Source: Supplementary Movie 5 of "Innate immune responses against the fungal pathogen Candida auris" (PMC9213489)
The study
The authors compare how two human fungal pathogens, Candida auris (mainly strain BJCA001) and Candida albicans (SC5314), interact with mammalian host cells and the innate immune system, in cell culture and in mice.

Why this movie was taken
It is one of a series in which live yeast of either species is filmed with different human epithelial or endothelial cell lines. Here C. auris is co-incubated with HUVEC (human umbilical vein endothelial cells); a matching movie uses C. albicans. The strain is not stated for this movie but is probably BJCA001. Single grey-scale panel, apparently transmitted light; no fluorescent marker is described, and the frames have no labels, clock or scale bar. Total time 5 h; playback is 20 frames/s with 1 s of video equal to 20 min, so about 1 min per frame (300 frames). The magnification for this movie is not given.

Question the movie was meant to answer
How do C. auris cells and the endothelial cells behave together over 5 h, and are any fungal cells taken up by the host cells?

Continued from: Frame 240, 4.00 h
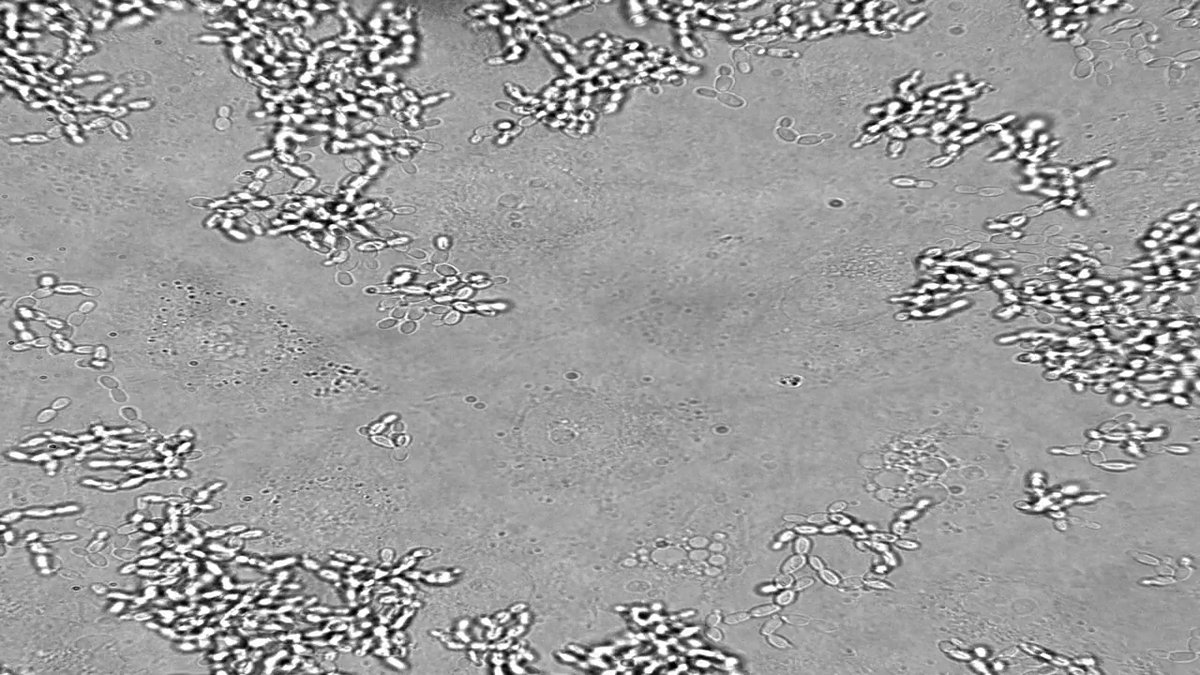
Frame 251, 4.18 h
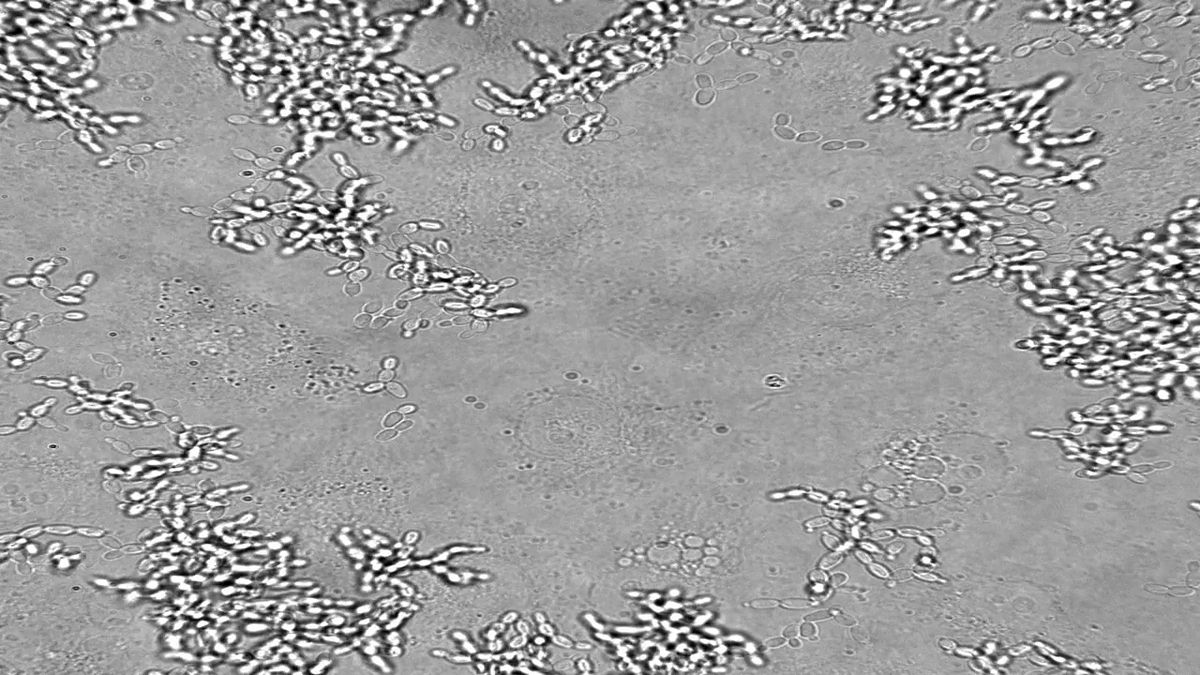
The small *C. auris* group left of the central host nucleus now breaks free, settling the doubt in my last note: these yeast were outside the endothelial cell, or at least not held inside it. The compact group stays put until about 4.11 h, then opens into two separate groups by 4.18 h, one shifting up to the host granules. Such abrupt release fits loss of a weak surface attachment, not escape from a phagosome.

Links within the larger masses also loosen. The left arm of the right-hand colony swings upward and its dense connection thins by 4.15 h, leaving mainly flat, single-layer chains between them. The central clump goes from two linking chains to one narrow link, and a lobe of the lower-left colony pulls partly away. Joining continues locally: a star-shaped group merges with its neighbour below the right-hand colony by 4.03 h.

Endothelial nuclei and vacuoles stay in place, with no uptake or clear hyphae evident.

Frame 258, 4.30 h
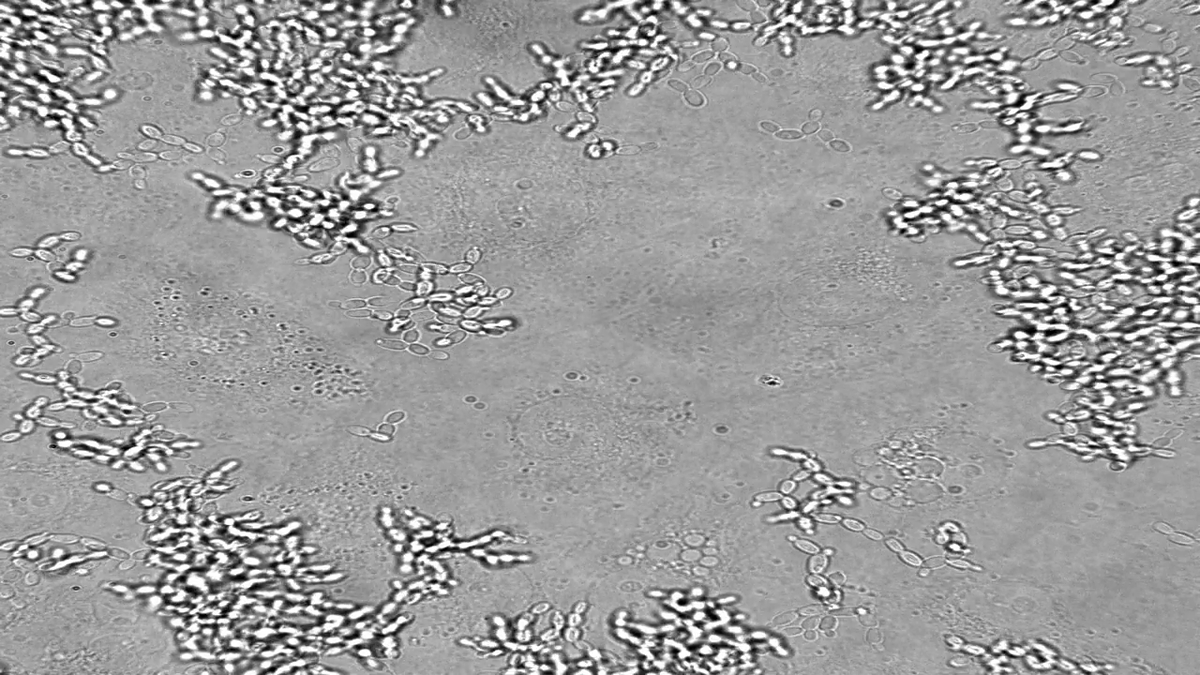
Joining among the *C. auris* masses leads again, and the aggregates are becoming a nearly continuous fungal network at the margins of the view. The upper mass bridges to the chain group beside it by about 4.28 h. The small clump below the right-hand colony merges with it, while the colony's free edge spreads outward as loose chains. These contacts form within minutes, so drift and cell-to-cell contact explain them better than budding.

Detachment still redistributes the yeast. The group linking to the lower-left colony pulls away by 4.28 h and packs against its other neighbours. Below the vacuolated endothelial cell, the star-shaped group unfolds into a long single-file chain. Its cells are elongated but pinched at each junction, which fits unseparated daughters rather than a true hypha.

One of the two groups released near the host granules leaves that spot by about 4.25 h, further evidence that it was extracellular. Host nuclei and vacuoles hold their positions, with no uptake evident.

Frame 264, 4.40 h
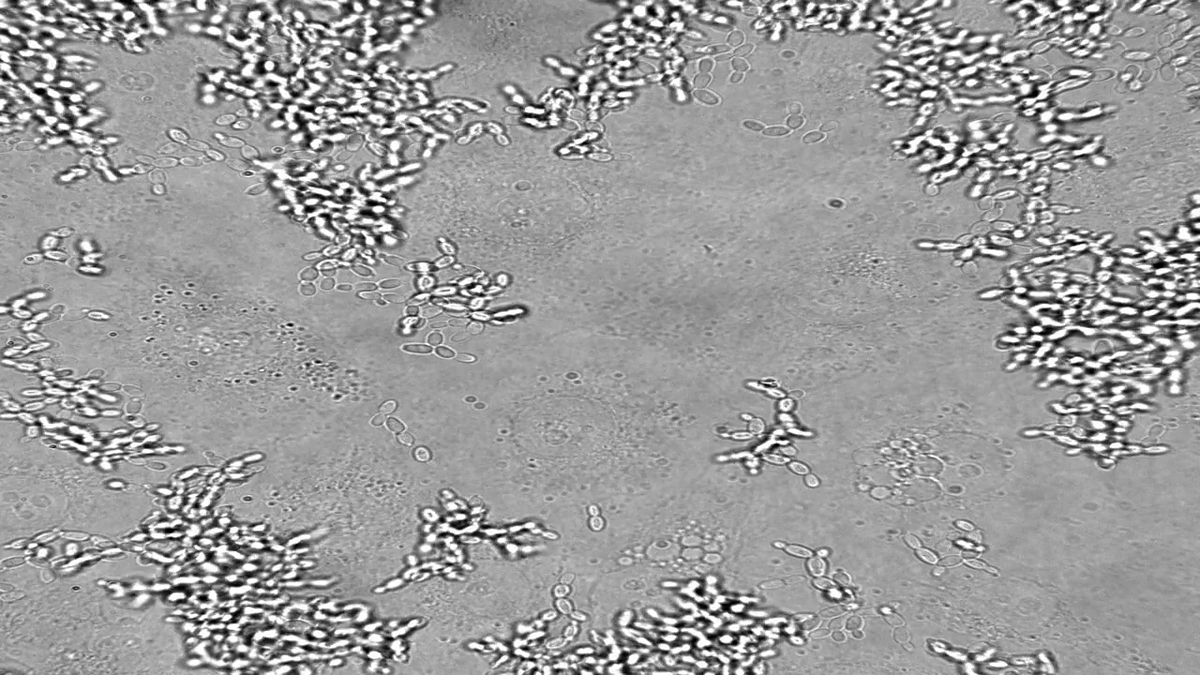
The *C. auris* network at the margins is breaking at its thin links, so the near-continuity I described last time was short-lived. The upper mass and its neighbouring chain group stay bridged until about 4.38 h, then a gap opens within a minute or so. The lower-left colony also loses its right-hand branched arm, which drifts clear as a separate clump. Below the vacuolated endothelial cell, the long single-file chain breaks by about 4.33 h, leaving a compact star-shaped group and short fragments. Since these cells looked like unseparated daughters, late mother–daughter separation may have helped drag to part them.

Joining continues elsewhere. The dense arm above the right-hand colony swings upward abruptly at about 4.38 h and packs against the upper chains, leaving only a flat, narrow connection to its former colony. The central clump draws in its left arm and sits more broadly against the upper mass.

Host nuclei, granules and vacuoles hold their positions, with no uptake or clear hyphae evident.

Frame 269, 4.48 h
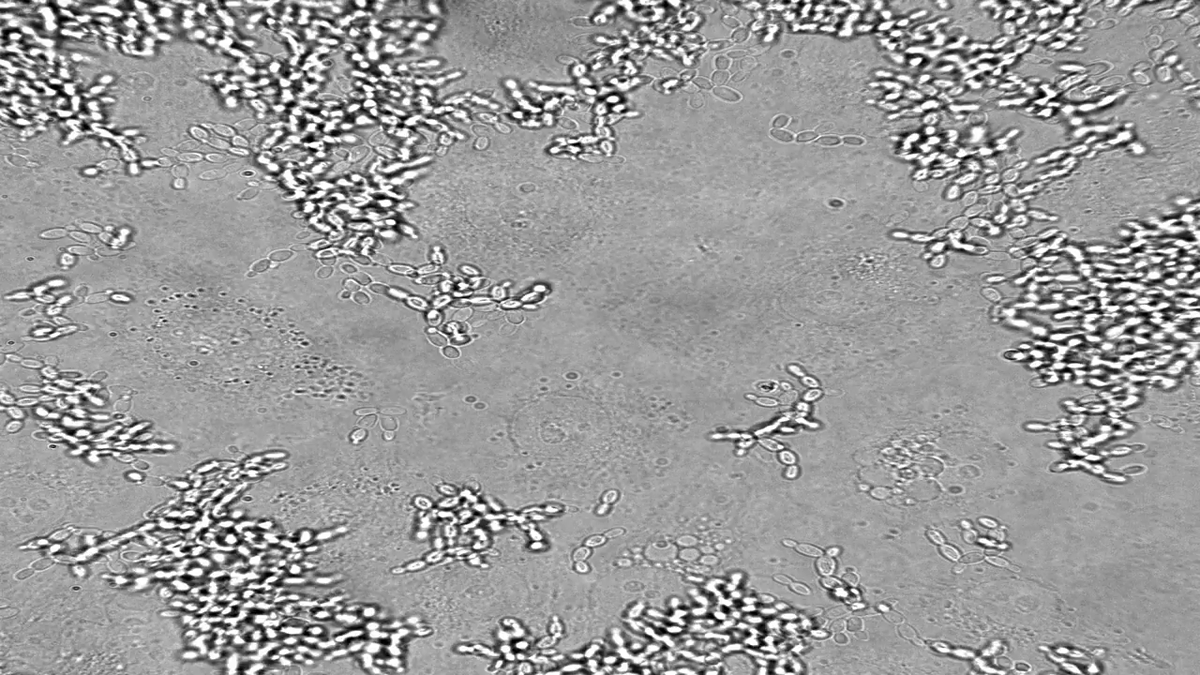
Contacts between the *C. auris* masses re-form as readily as they broke: the upper mass and its neighbouring chain group touch again by about 4.43 h, and the central clump again extends a chain to the branched group beneath it. Rejoining within minutes fits weak yeast-to-yeast adhesion or entanglement, with drift bringing the surfaces together. The right-hand colony closes several internal gaps and becomes denser, probably mainly by branches folding inward, while its lower tail narrows to a thinner neck.

Small groups remain mobile. A short chain leaves the aggregate beside the lower vacuolated endothelial cell by 4.43 h, and a free pair meets a clump's arm at about 4.46 h but separates again, so contact alone does not secure attachment. Left of the central host nucleus, an open chain folds into a compact group.

Host nuclei, granules and vacuoles stay in place, so these mobile yeast still appear extracellular. No uptake or clear hyphae are evident.

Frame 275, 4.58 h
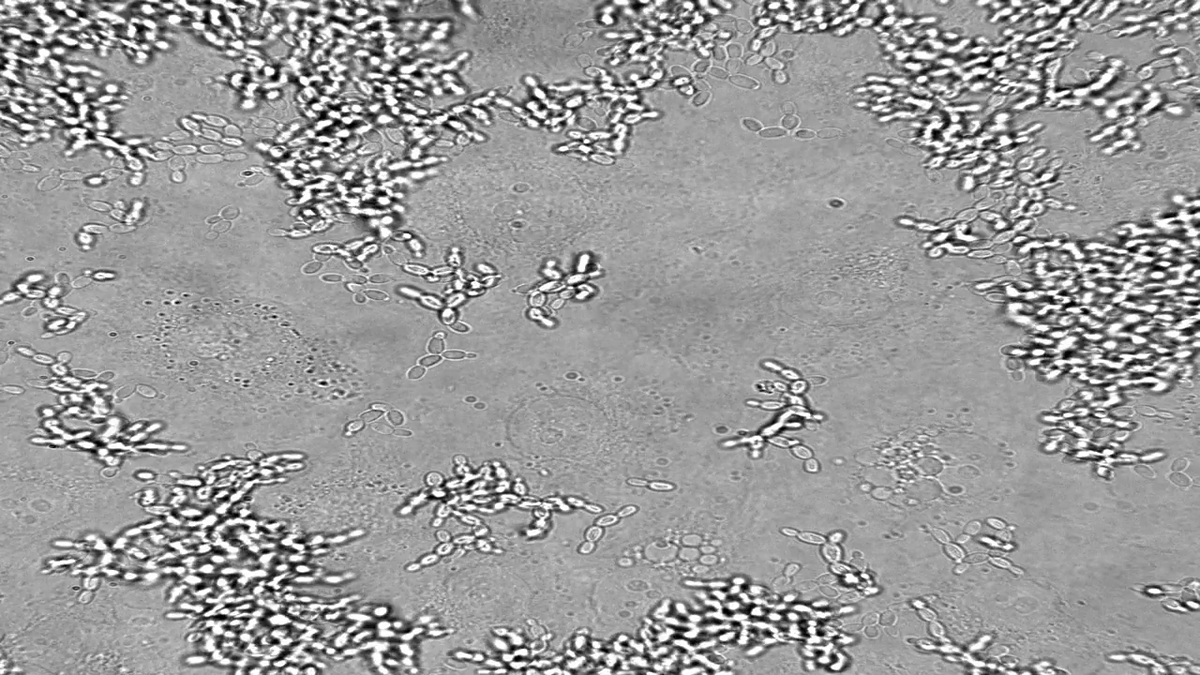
Raised branches of the *C. auris* network now snap off while the flat chains beneath them hold, suggesting that cells touching the endothelium are better anchored than those lifted into the medium. Above the right-hand colony, a long raised arm stays joined to the flat chains until 4.55 h, then breaks at its base by 4.57 h and folds up beside the upper chains. The flat chains barely shift and still link the colony to its neighbours. Drag on the exposed arm probably broke a weak junction.

The branched group beneath the central clump also divides: a small group separates from its lower side by about 4.53 h, and its right arm breaks away as a compact clump by 4.55 h. Elsewhere, the compact group left of the lower vacuolated endothelial cell unfolds, bringing one arm close to a free chain, while the upper mass stays bridged to its neighbour.

Host nuclei, granules and vacuoles remain in place, with no uptake or clear hyphae evident.

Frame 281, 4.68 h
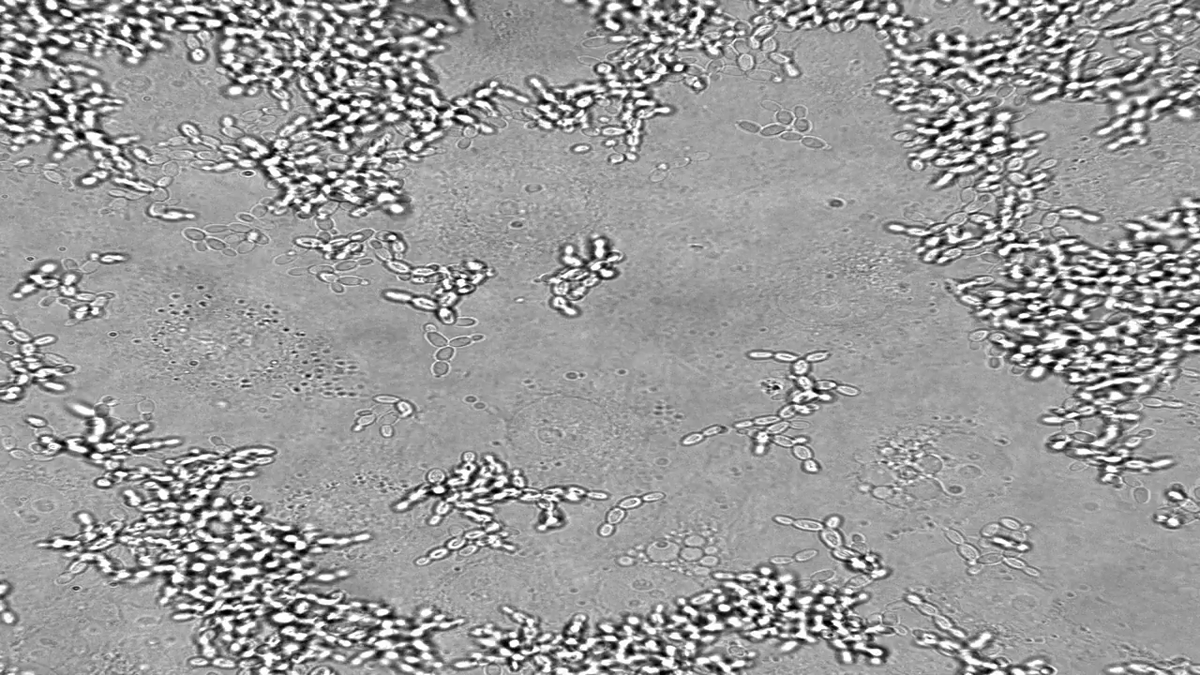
The right-hand *C. auris* colony now spreads toward the flat chains above it. Over about six minutes its free edge advances roughly one cell length across the endothelium and the gap to the chains narrows. Budding is too slow for this, so the raised, loosely linked branches probably sag or drift sideways. The flat chains hold their place, supporting their better anchorage. A branch spans from the colony's upper edge to them by 4.65 h, but by 4.68 h it has let go at the colony and stays with the flat chains, so its cells have in effect changed partners.

The central clump draws its lower tip up at about 4.67 h, parting from the branched group beneath it, and packs against flat chains on its other side. Near the lower-left colony, a branched group splits by 4.68 h; one half contacts the colony. Right of the central host nucleus, a compact group unfolds abruptly at 4.67 h, and a free pair drifts up to its arm.

Host granules and vacuoles stay in place, with no uptake or clear hyphae evident.

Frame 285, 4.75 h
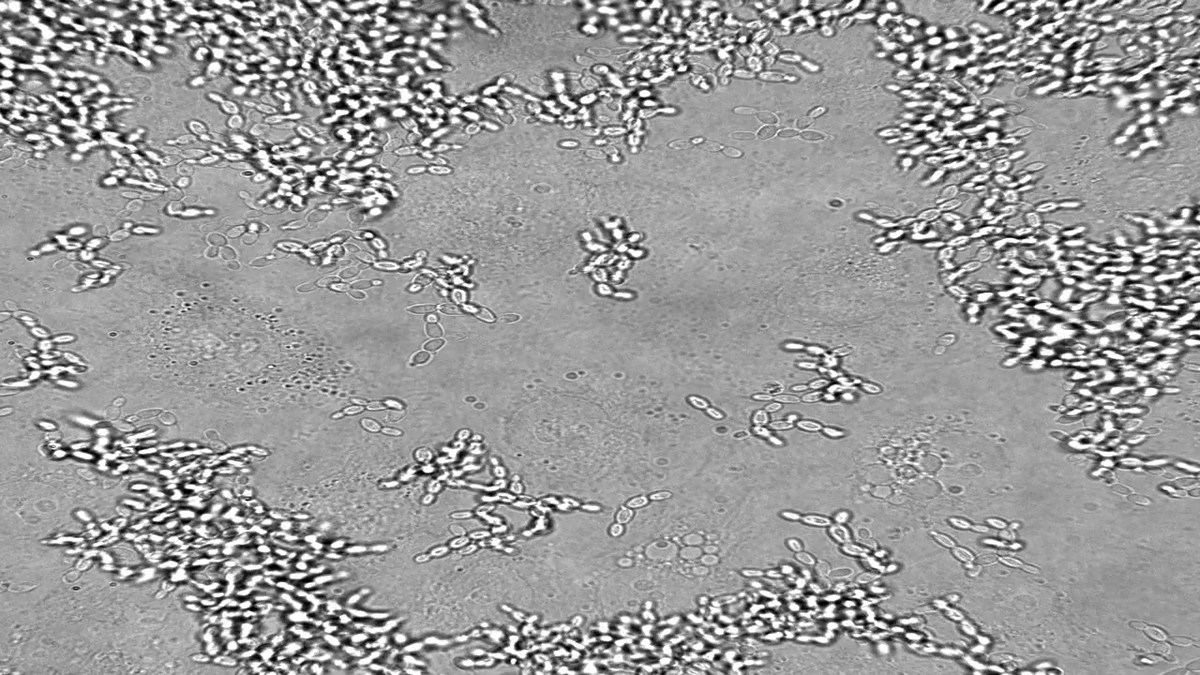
The right-hand *C. auris* colony now connects more firmly with the flat chains above it: a branch at its free edge bridges their gap by 4.70 h and still holds at 4.75 h, leaving a small open loop beside the older link. This is a different site from the upper-edge contact lost at 4.68 h, which stays open, with its branch still carried by the flat chains. Joining this fast fits branches drifting into contact and sticking or tangling, not budding. The aggregate along the lower edge of the view likewise meets the chain beside it.

Small groups still break off. The same colony holds a short chain out from its free edge from 4.70 to 4.73 h, and by 4.75 h a pair lies free nearby, probably shed from it. Right of the central host nucleus, the branched group separates into a compact upper part and a lower chain by 4.70 h. The free pair that had come up to this group never settles; it lingers at the lower chain's tip, then swings clear by 4.75 h. Such free pairs could seed new clumps.

Host nuclei and vacuoles stay in place, with no uptake or clear hyphae evident.

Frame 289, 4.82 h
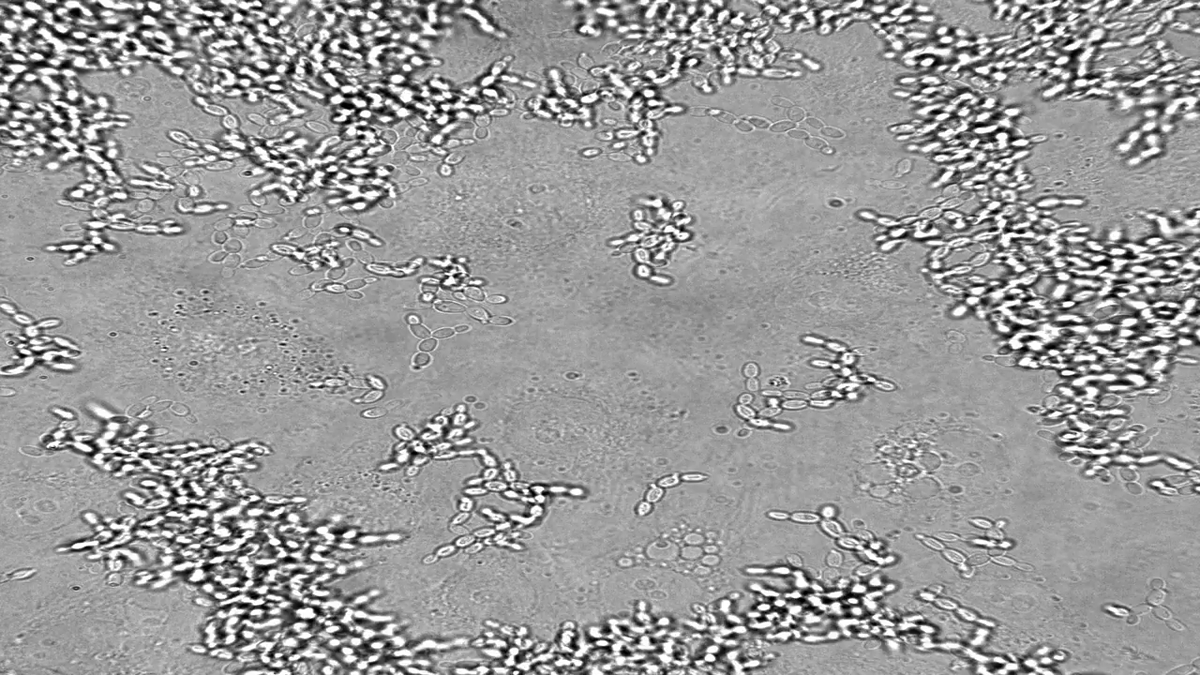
Reattachment outpaces shedding among the small *C. auris* groups. The free pair beside the lower chain right of the central host nucleus swings back to it by about 4.78 h, slips slightly clear, then stands on it as an upright arm by 4.82 h, so my suggestion that such pairs seed new clumps does not hold for this one. That chain has also met the compact group above again by about 4.77 h and stays against it. Beneath the upper masses, a free short chain lines up with a flat branched group and is linked to it by 4.82 h, and a small group at the left meets an arm of the upper mass. Such fast, reversible joining again fits drift plus weak adhesion or entanglement.

Contact is not always productive: the free pair beside the right-hand colony tumbles near its edge but stays separate. That colony's bridge and open loop hold, while the compact clump above the central nucleus drifts steadily toward the colony.

Host granules and vacuoles keep their places, with no uptake or clear hyphae evident.

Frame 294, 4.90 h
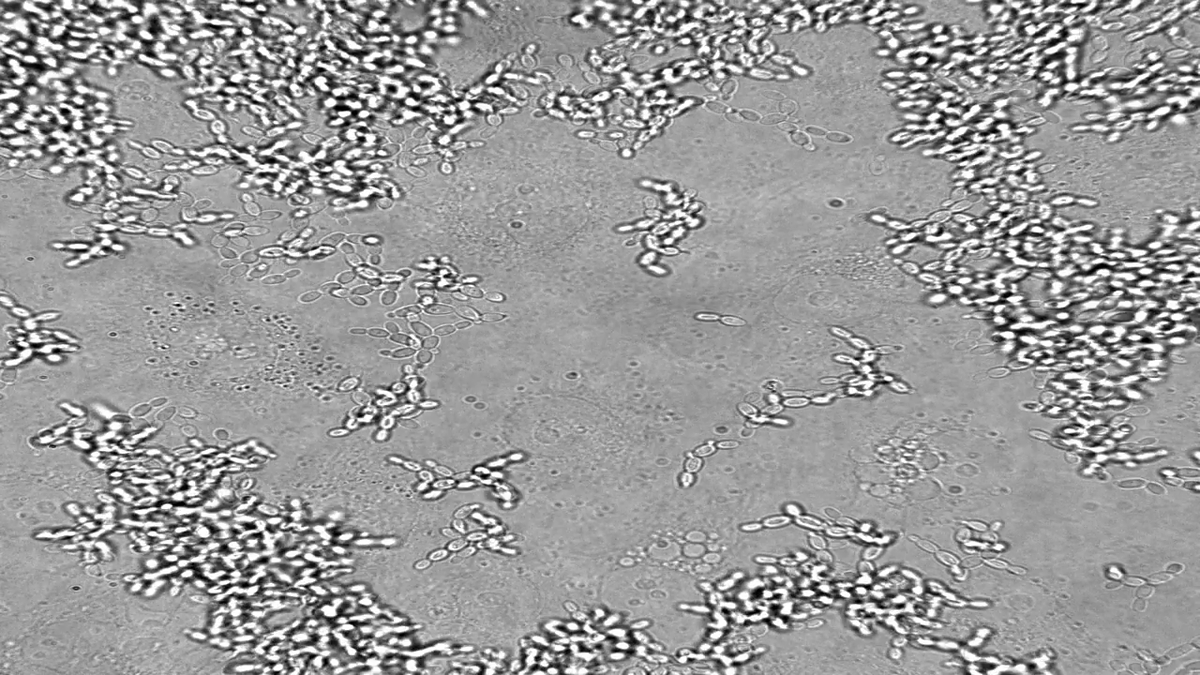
Partner exchange now dominates among the small *C. auris* groups: they leave one chain and join another within minutes. The compact group left of the central host nucleus detaches from its branched neighbour by about 4.88 h and meets the flat chains above it by 4.90 h, while the neighbour it left splits in two. A short chain beside the host granules leaves within about a minute, probably joining those same flat chains, so this yeast too was extracellular.

The pair that had become an upright arm breaks away by 4.83 h and drifts off, so my doubt about such pairs seeding new clumps was premature. The aggregate along the lower edge also parts at a thin link.

A raised arm at the upper right swings sideways by 4.87 h, while the flat chains by the right-hand colony hardly shift, again fitting better anchorage at the endothelium. Host granules and vacuoles stay in place, with no uptake or clear hyphae evident.

